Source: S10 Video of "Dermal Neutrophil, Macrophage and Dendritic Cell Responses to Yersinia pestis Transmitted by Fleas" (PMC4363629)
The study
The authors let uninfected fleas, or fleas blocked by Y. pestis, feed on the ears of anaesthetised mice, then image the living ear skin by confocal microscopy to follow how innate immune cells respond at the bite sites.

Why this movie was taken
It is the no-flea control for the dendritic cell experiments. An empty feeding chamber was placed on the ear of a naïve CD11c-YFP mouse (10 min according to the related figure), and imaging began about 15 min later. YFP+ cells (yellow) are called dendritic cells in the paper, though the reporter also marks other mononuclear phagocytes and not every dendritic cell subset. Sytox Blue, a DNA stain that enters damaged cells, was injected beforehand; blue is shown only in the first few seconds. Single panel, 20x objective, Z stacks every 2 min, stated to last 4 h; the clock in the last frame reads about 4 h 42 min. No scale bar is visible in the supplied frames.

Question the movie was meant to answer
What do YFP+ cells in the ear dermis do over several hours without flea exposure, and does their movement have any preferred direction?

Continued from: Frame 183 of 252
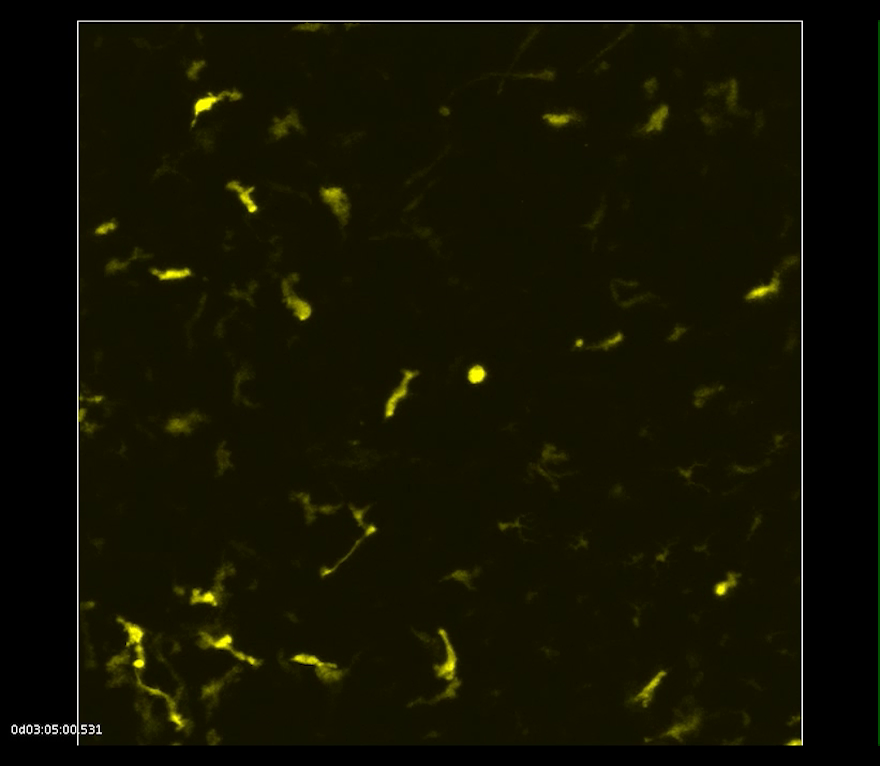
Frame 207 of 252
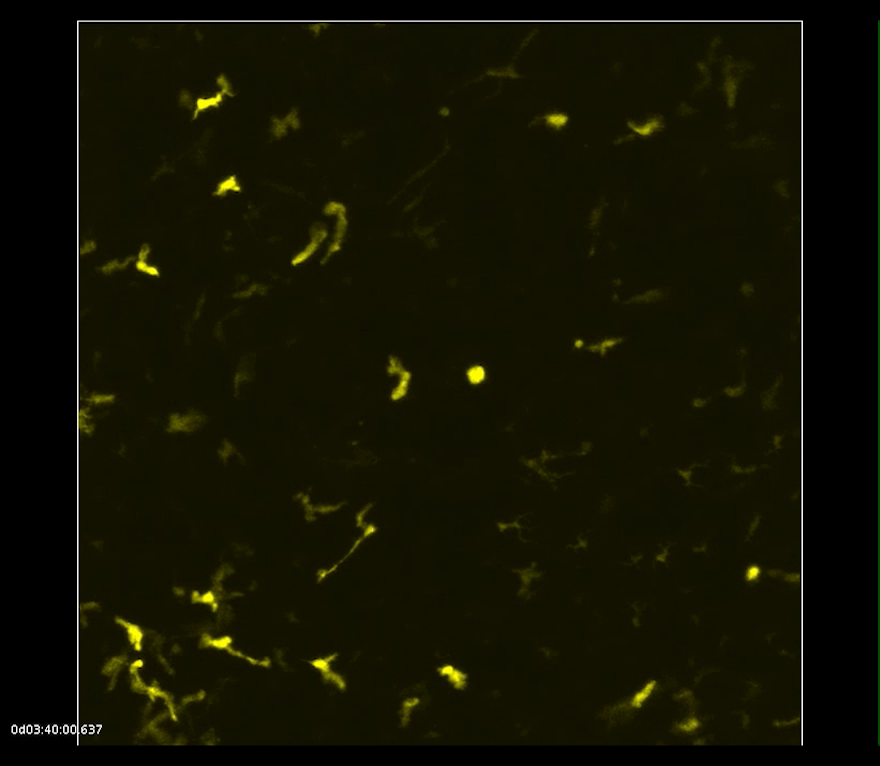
The YFP+ cells keep to the mixed pattern, but a few now hold a direction long enough to travel. A bright far-side cell slides steadily to the field's edge and leaves by about 215 minutes, a dimmer cell below centre crawls the same way by more than a body length, and a third follows later. This could be a local bias, but other cells differ: a rod near the opposite edge briefly sends a slender process inward at about 197 minutes, withdraws it and ends shifted outward.

One upper cell reverses, extending and crawling toward its neighbour, which also reaches toward it. They appear to touch by about 205 minutes, then lie side by side with a narrow gap at 220, too brief a meeting to tell contact from overlap in depth.

The spherical cell has stayed round for about 40 minutes without cleaving, making division less likely. Its retained YFP argues against lysis, though not against early death. The Y-shaped cell keeps its body in place and its long process out, but its two-armed fork shrinks to one short curved arm by about 210 minutes: even anchored cells rebuild one end at a time. No cluster forms.

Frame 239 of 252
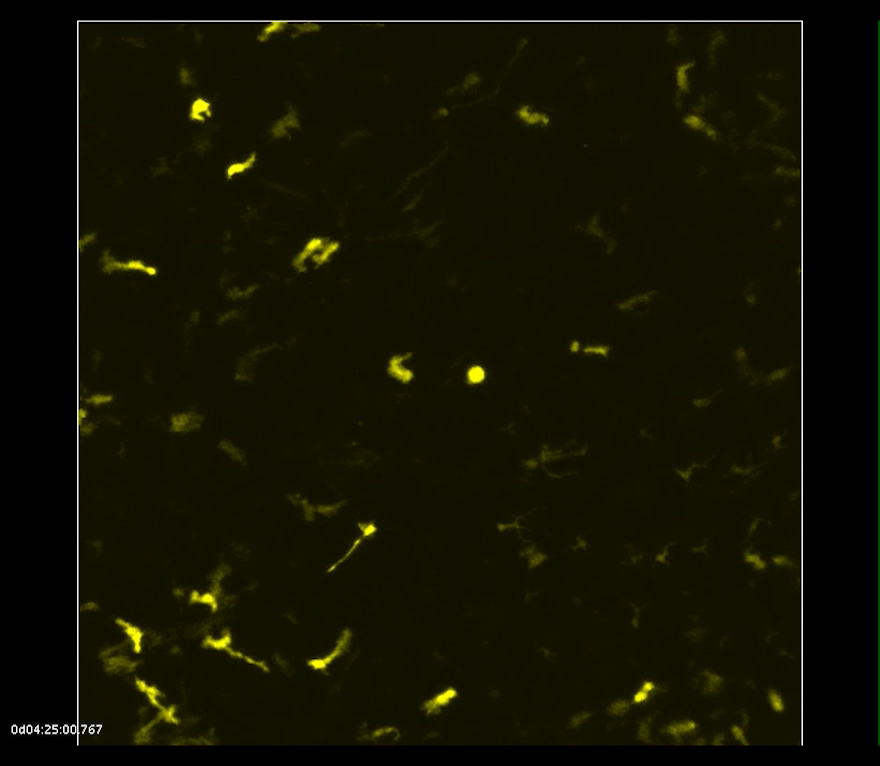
The YFP+ cells are still remodelling, and the pair that met in the upper tissue stays together. Between about 225 and 237 minutes the two shorten into one lobed mass, then separate into short, parallel strands that still nearly touch at 265. A shared matrix track or real adhesion would fit this lasting closeness, as would overlap in depth.

Two neighbours near the upper edge, which had earlier approached each other, now go opposite ways. One travels more than a body length, mostly by 242 minutes, and then stalls, and the moving cells as a whole split about evenly between directions, so local polarity still explains movement better than a shared cue. Elsewhere an upper cell rounds up while the one below it elongates, and the central dumbbell curls into a crescent. The Y-shaped cell draws in what was left of its fork by about 255 minutes and becomes a compact body with one long process, still in its original place.

More YFP+ cells appear around one lower corner, at least one moving inward from the edge. They stay spread out, and depth change may contribute, so this is not clear recruitment. The spherical cell has been round and immobile for about 85 minutes, making mitosis still less likely.

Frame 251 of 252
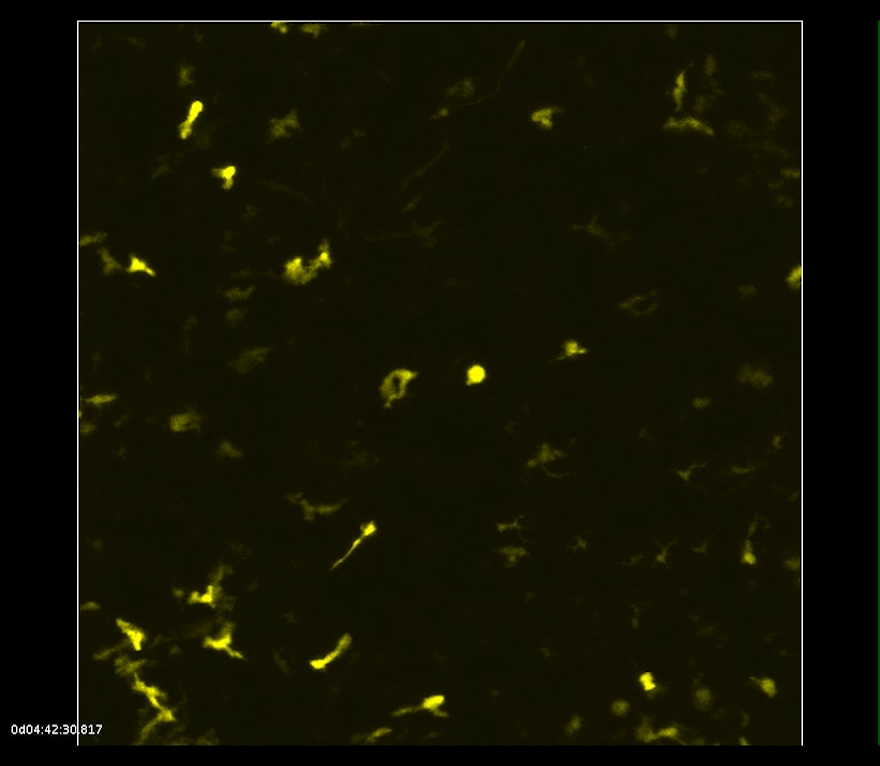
The YFP+ cells end as they began, remodelling on independent schedules without gathering. The central crescent cell branches by about 270 minutes and closes into a ring by 275 that persists to the end. It may be wrapping a fibre, capillary or unlabelled cell, or its arms may only overlap in depth. The rounded upper cell extends a process away from its body by 275 while its lower neighbour withdraws one. A cell in the densest group shortens a long arm.

Right of centre, a rod draws up into the small bright piece ahead of it, becoming one compact cell. That piece was probably its own tip on a thin bridge, so some apparent fragments elsewhere may be linked too. The sphere grows a small bud on one side, faint at about 267 minutes, clear by 275 and kept to the end; it could be a first new process or a bleb, so recovery and slow death both remain open.

A cell enters at the far edge, but others stay anchored. Over about 4.7 hours, single cells can keep a course, one travelling nearly six cell lengths to one side and another almost as far to the opposite side, yet the network shows no lasting shared direction and no focus, the baseline for judging flea-induced recruitment.

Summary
Mouse ear dermis holds a scattered network of YFP+ mononuclear phagocytes that, in skin generally, survey the matrix by extending and retracting processes. The opening frames hold time zero, when the Sytox signal is almost all thin lines, probably hairs or fibres, so no injury focus is evident. By 32 minutes most cells are reshaping in place. From about 42 minutes a minority crawl, typically stretching forward and then drawing in the rear, probably by actin protrusion and myosin contraction. Between about 55 and 100 minutes most movers head toward one side; by 120–140 minutes they split evenly. Cells turn by moving into a side branch (about 65 minutes) or by reversing polarity (about 125–140 minutes), while small star-shaped cells stay anchored. A Y-shaped anchored cell lengthens one process and loses its fork without moving its body. One central cell rounds up slowly, is spherical by about 180 minutes and stays in place to 282 minutes. Late on, more cells appear near one lower corner, but stay dispersed. The network remains active and unfocused.

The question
The movie answers most of it. Without fleas, YFP+ cells mainly probe in place: after removing tissue drift (about half a cell length in all), about two-thirds of the tracks followed for 40 minutes or more end within one cell length of their start. A few travel three to six lengths, the two longest going opposite ways. No focus forms (compare frames 1, 75, 137, 183 and 251). There is no lasting preferred direction, but there is a temporary one: at 77–102 minutes (frames 107–125) some twelve of about 15 movers go the same way, more than chance would readily give. It fades by frame 151, and movers later split about evenly (frame 239). Its cause is not shown. Limits are one ear, automatic tracking that can swap neighbours, cells changing depth or leaving, and no scale bar.

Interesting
1. The central cell stays round and in place for about 100 minutes (frames 183–251) without dividing, then grows a small bud in the last 10–15 minutes. The study's uninfected-flea movie also contains YFP+ cells that round up, one staying so for about two hours, so this is not peculiar to the unbitten ear. It could be loss of polarity, slow death or an effect of handling or imaging. I am confident of the rounding, not its cause. Continuous Sytox, annexin V and a caspase reporter would test this.

2. Small star-shaped cells hold position throughout while brighter cells crawl. Langerhans cells are the leading guess: in CD11c-YFP ears they are YFP+, many-armed and sessile, whereas dermal dendritic cells crawl and macrophage-like dermal cells were barely detectable (PMC2583051). The behavioural difference is fairly certain; identity is a guess. Depth-resolved imaging with collagen second harmonic, followed by langerin, CD64 and MHC II staining, would separate them.

3. A central cell closes into a ring by about 275 minutes that persists to the end (frame 251). It may wrap a capillary, fibre or unlabelled cell, perhaps before uptake. Confidence is low, since arms may overlap in depth. Finer Z-stacks with vessel, collagen and nuclear labels would show what it encloses.

